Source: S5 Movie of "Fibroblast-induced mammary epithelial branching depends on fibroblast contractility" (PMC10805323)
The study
The authors grow mouse primary mammary organoids (epithelial fragments with inner luminal and outer myoepithelial cells) in 3D Matrigel with primary mammary fibroblasts, and test how fibroblasts influence epithelial shape.

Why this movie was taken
Drugs added to the medium act on both cell types, so the authors targeted Myh9, a non-muscle myosin II heavy chain gene, in fibroblasts only. Myh9 fl/fl fibroblasts were transduced with adenovirus carrying GFP alone (Ad-GFP, control, left) or Cre plus GFP (Ad-Cre-GFP, knockout, right), then mixed with organoids the next day. Top row: bright-field; bottom row: fluorescence of the same fields. Red is tdTomato in the epithelial organoids; cyan is GFP, marking transduced fibroblasts. Transduction is mosaic, so some fibroblasts carry no GFP. The printed clock runs from 0 to 79.5 h (caption says 4 days), about 30 min per frame judging from the clock and frame count. Scale bar 100 µm.

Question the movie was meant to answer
How do organoid shape and fibroblast behaviour develop over time in co-culture with control or Myh9-knockout fibroblasts?

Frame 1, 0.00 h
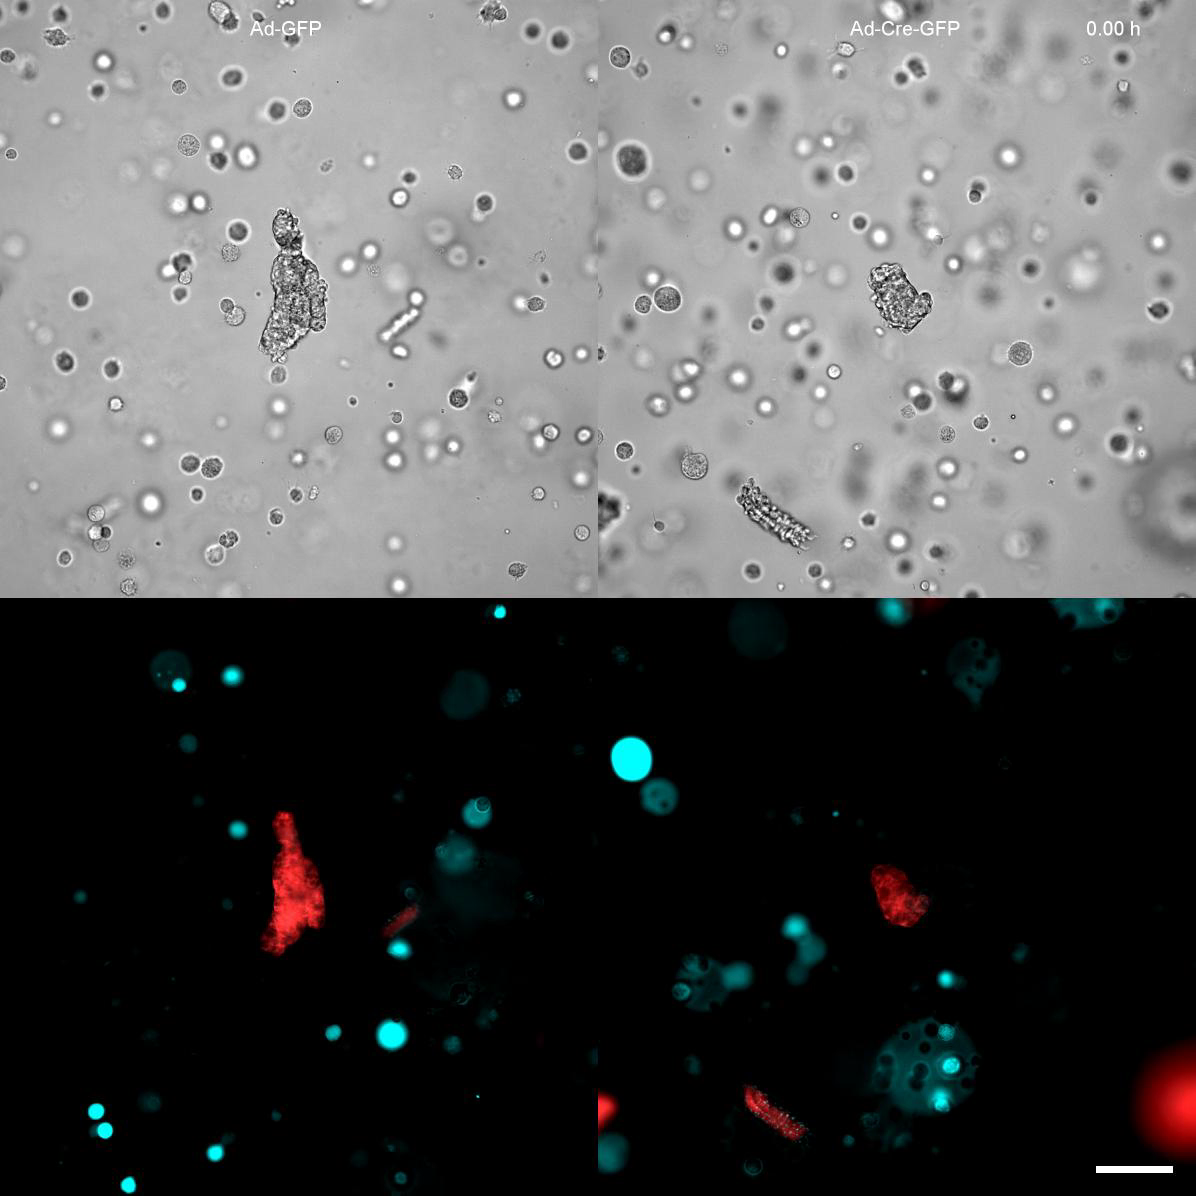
Mammary organoids and fibroblasts have just been embedded together in Matrigel, and neither has visibly begun to remodel. Each organoid is a piece of ductal epithelium, with luminal cells inside and contractile myoepithelial cells facing the matrix. In other work such fragments round up and, given growth factor or fibroblast support, form branches. Fibroblasts can supply secreted signals, and they can also pull on matrix and epithelium through actin and non-muscle myosin II. Myh9 encodes the heavy chain of myosin IIA, so deleting it in fibroblasts alone asks whether their contractility matters for epithelial shape, leaving the epithelium's own myosin intact.

The fibroblasts are still single, round and scattered, without protrusions, as expected of cells freshly detached and suspended in gel; few if any appear to be pulling on an organoid yet. GFP marks only a minority of the round cells seen in bright-field, so unmarked, probably unrecombined fibroblasts remain in the knockout culture. Myosin IIA made before Cre acted may also persist for a while. The tdTomato-positive fragments keep jagged outlines from tissue digestion. The control organoid starts longer and larger than the knockout-side one, so shape must be judged against each organoid's own start.

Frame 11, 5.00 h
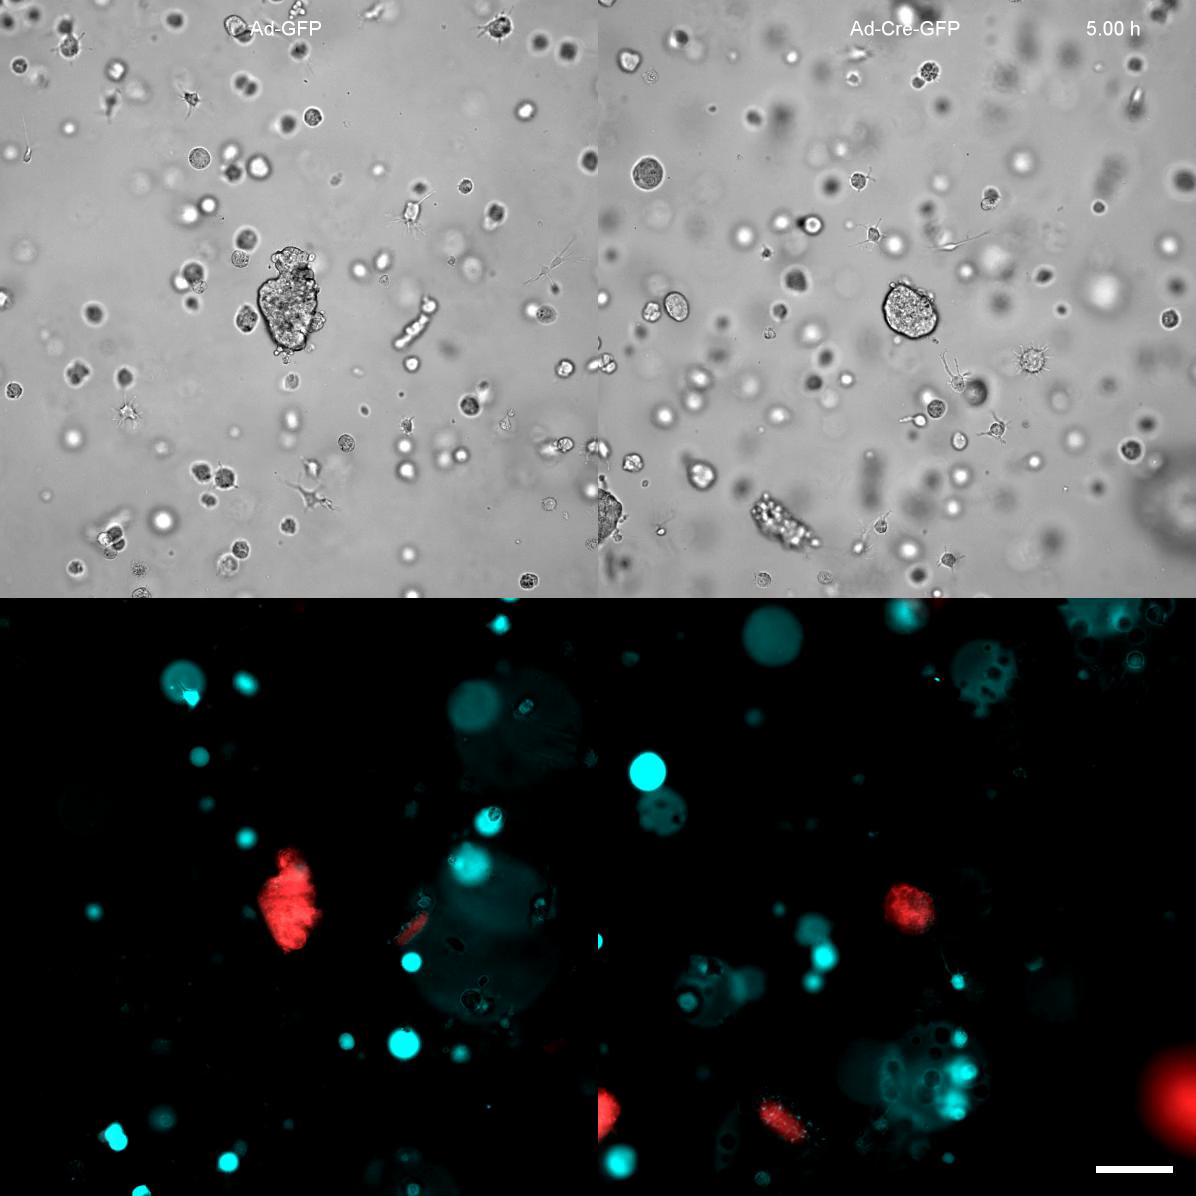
The epithelium is sealing and compacting itself while the fibroblasts take their first hold of the matrix. The control organoid has shortened from about 195 to 135 µm, its narrow end drawn back to a knob, and the smaller knockout-side fragment became a smooth oval by about 3.5–4 h. Cells re-forming E-cadherin junctions and tightening cortical actomyosin probably drive this, minimising exposed surface. It happens in both cultures while the neighbouring fibroblasts are mostly still round, so it looks intrinsic to the epithelium. The control's slower rounding may simply reflect its longer start. The rod-like knockout-side fragment compacts less cleanly, with loose round cells at its edge.

Scattered fibroblasts in both cultures now extend spiky or long thin processes into the Matrigel. At least one GFP-positive cell on the knockout side does so, near the central organoid, so Cre exposure has not prevented protrusion. That does not test contractility, and residual myosin IIA may remain.

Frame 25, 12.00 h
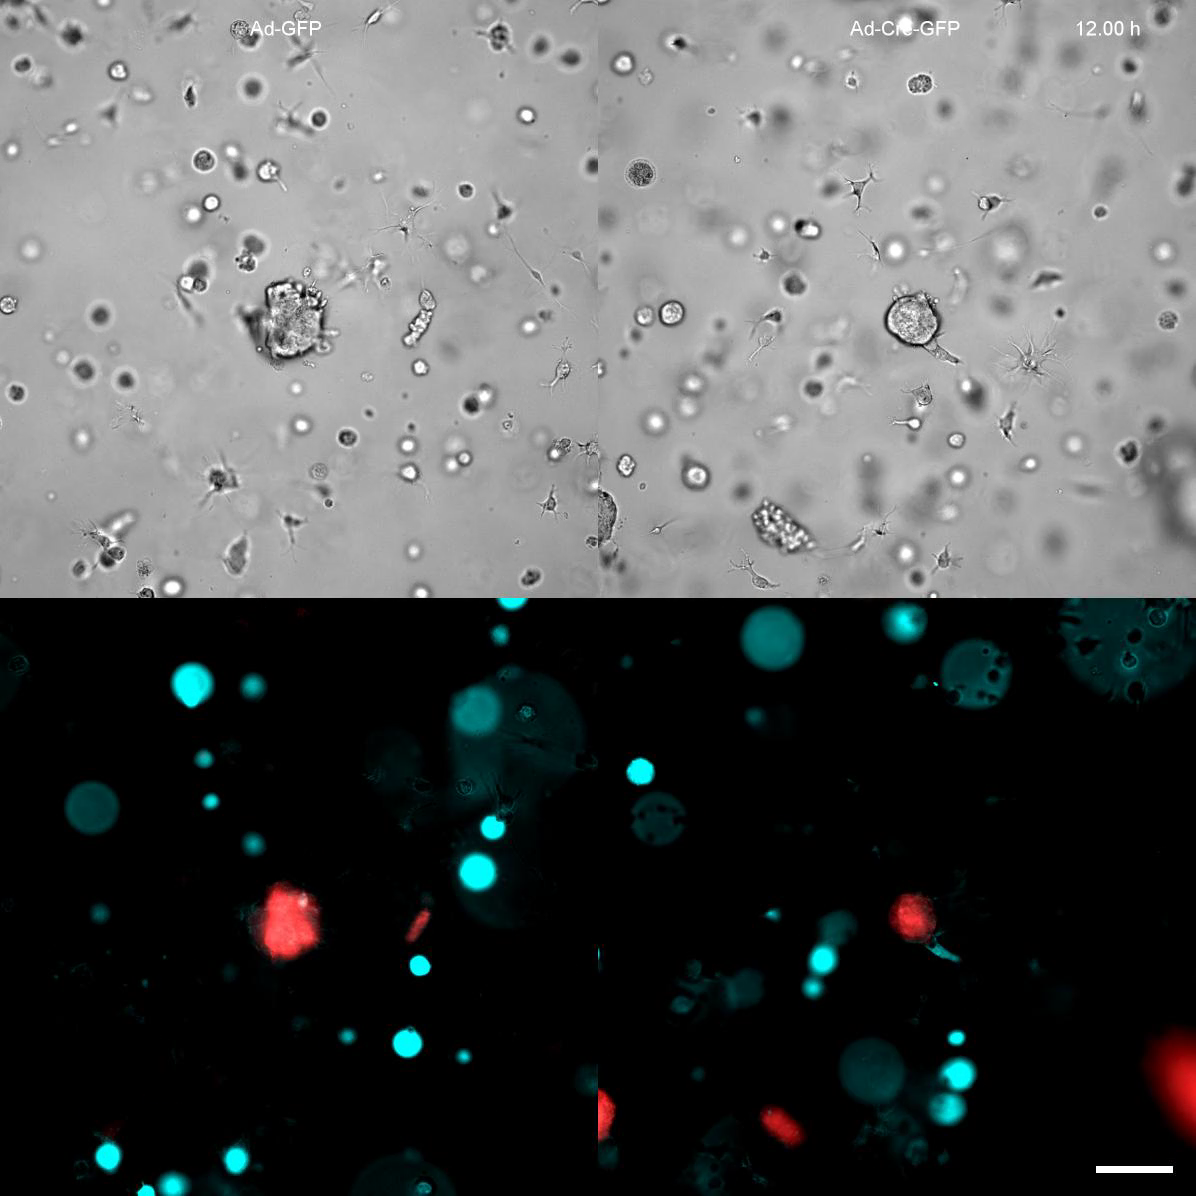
The fibroblasts have moved from first grip to full spreading, and some now reach the epithelium in both cultures. On the knockout side, a GFP-positive fibroblast has a thin process reaching the central organoid by about 6 h. Its body then shortens the gap and, by 12 h, lies as a stretched wedge against the organoid's edge. Exposure to Cre has therefore not blocked polarising, migrating or making contact, though residual myosin IIA could still be helping. The organoid itself stays round and smooth, so one attached cell has not visibly deformed it.

The control organoid continues compacting, absorbing its knob by about 11–12 h and ending roughly 100 µm long. From about 9 h a compact GFP-positive spot brightens on its shoulder, near the vanishing knob, so a transduced control cell has probably settled there, although it could lie above or below the tissue. The rim becomes rough and spiky, with dark cells pressed against it. These are probably mostly fibroblasts with little GFP, but protruding epithelial cells are possible.

Many bright GFP-positive cells remain round in both cultures, while many spread cells show little GFP, so general fibroblast spreading cannot yet be attributed to genotype.

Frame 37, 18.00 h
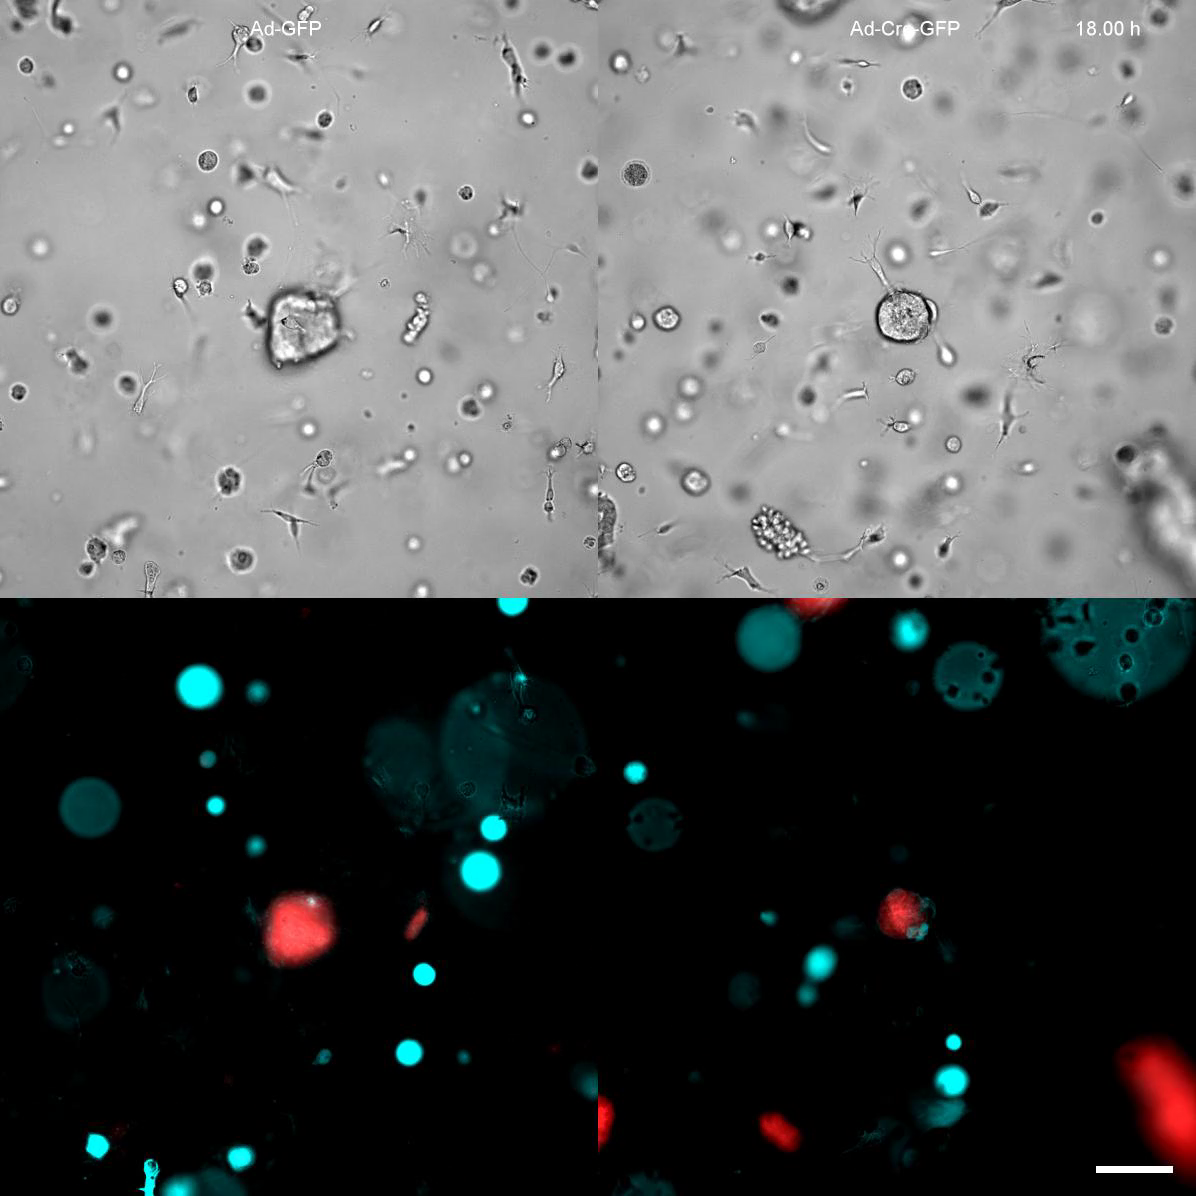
The epithelium is finishing its compaction while fibroblasts press closer in both cultures. The control organoid's ragged rim gives way by about 16–18 h to a blunt-cornered block, although softer focus contributes to the smoother outline. Surface cells are probably being drawn in by junctional and cortical tension; fibroblasts flattening onto the organoid could also help. The compact GFP-positive spot stays on its shoulder, a spindle-shaped cell appears across its face, and a dark cell remains at its edge.

On the knockout side, the wedge-shaped fibroblast has probably rounded into the compact GFP-positive knob that sits against the margin from about 14.5 h, so docking was not followed at once by spreading. A second, weakly GFP-positive fibroblast attaches to the neighbouring margin and flattens against it by 18 h. Elsewhere on the rim, a fibroblast with little visible GFP is anchored, sending branched processes outward. The organoid stays round, so contact by several cells, some of them Cre-exposed, has not yet produced buds. The rod-like fragment remains a loose cluster of rounded cells, now reached by a long fibroblast process.

More GFP-positive control fibroblasts are elongating, but shape alone does not reveal force.

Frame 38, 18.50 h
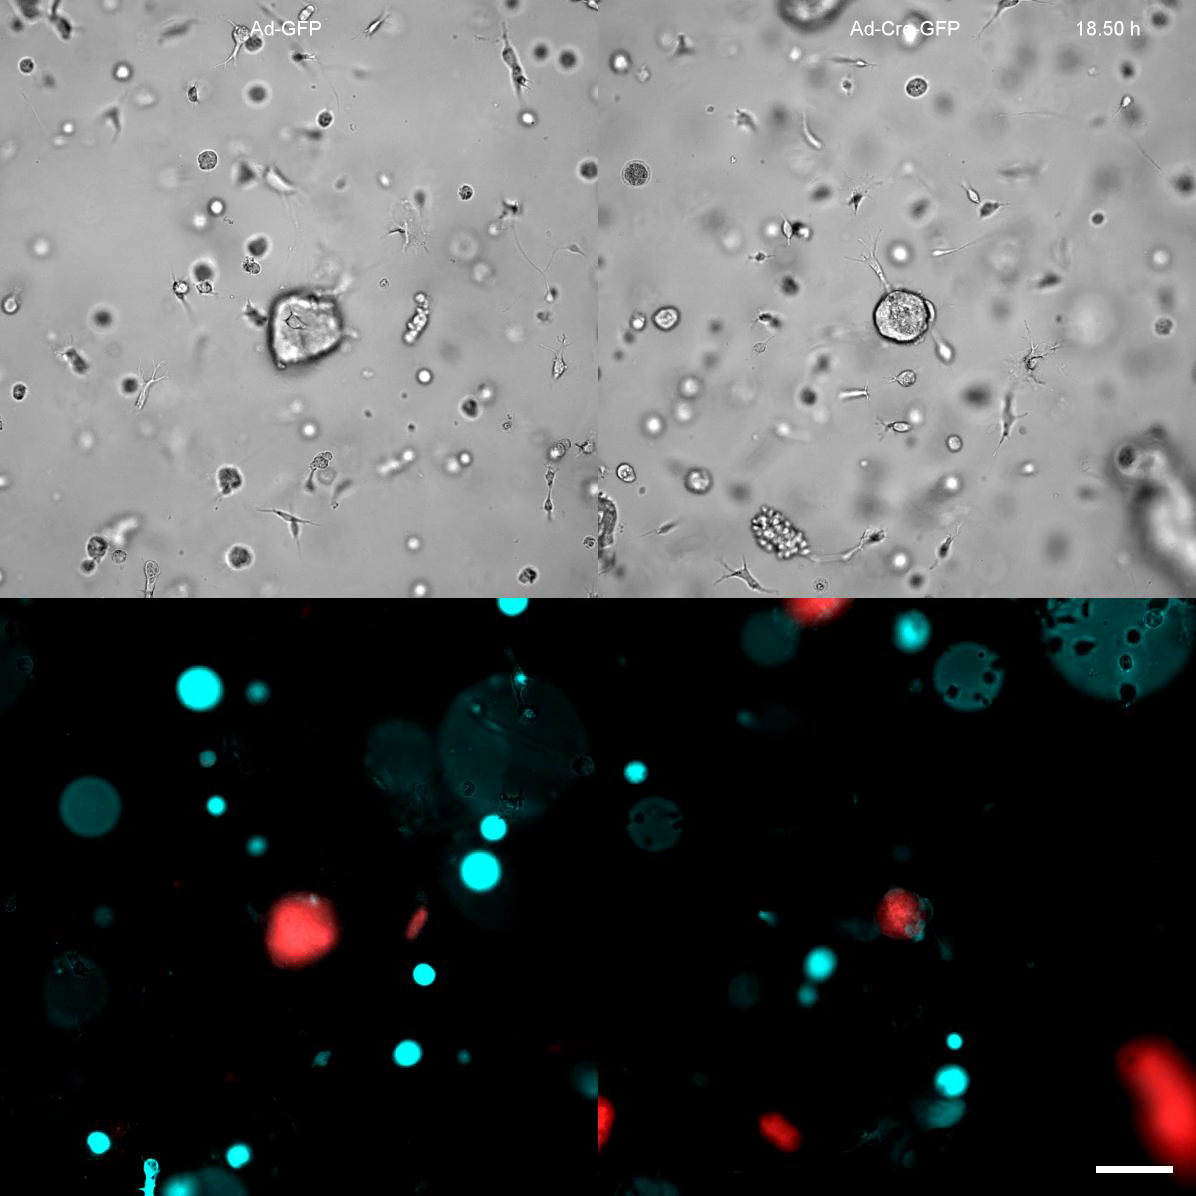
Over this half hour, fibroblasts keep probing the matrix while the two central epithelia hold their shapes. The control organoid stays a blunt-cornered block with its GFP-positive spot still on the shoulder, and the knockout-side organoid stays round, so fast compaction is largely over in these two and neither has begun to bud.

The clearest change is beside the central knockout-side organoid. A dim GFP-positive cell, on the side away from the earlier GFP patches, has lengthened toward the epithelium and its tip now overlaps or nearly meets the margin. It is out of focus, so it may pass above or below rather than touch. If it does make contact, this would be another Cre-exposed fibroblast recruited, probably by crawling along a protrusion. The GFP patches opposite persist, as does a teardrop-shaped, weakly GFP-positive cell tethered there, so that attachment lasts through this step.

Farther away, a fibroblast without visible GFP has sprouted more spiky processes, showing that protrusions turn over within 30 minutes.

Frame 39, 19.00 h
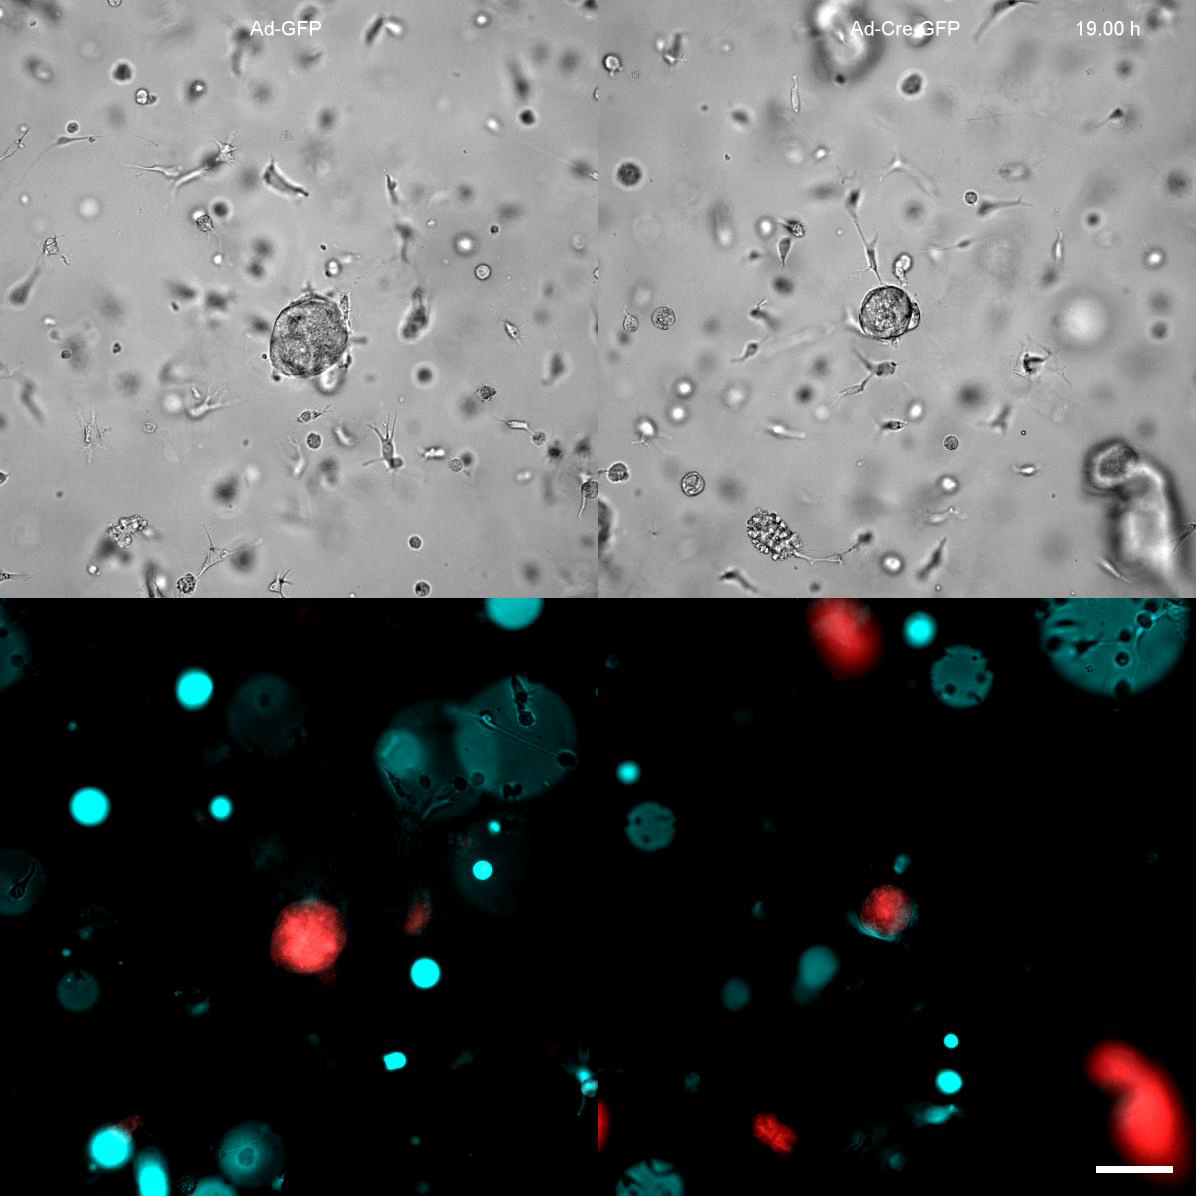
This step changes the viewing plane more than the tissue, and the new plane shows fibroblasts lying close against both epithelia. Many cells sharpen, blur or vanish together, so neither migration speed nor rapid remodelling can be read from it. On the knockout side, GFP hugs the margin as a thin crescent where the dim cell had been approaching. That Cre-exposed fibroblast had therefore probably reached the epithelium at another depth and flattened along it. A compact GFP-positive cell near another part of the edge lies where a blurred round one already was, so it has mostly just come into focus. The teardrop-shaped cell is no longer visible, and whether its tether holds cannot be judged. The fibroblast with little GFP stays anchored, seen now as a long, stretched strand into the matrix. The organoid remains round.

The control organoid appears as a smooth oval of roughly 100 µm, with flattened cells at its rim that are probably fibroblasts. Its tdTomato extent hardly differs from half an hour earlier, so the lost corners reflect depth more than a sudden change of shape.

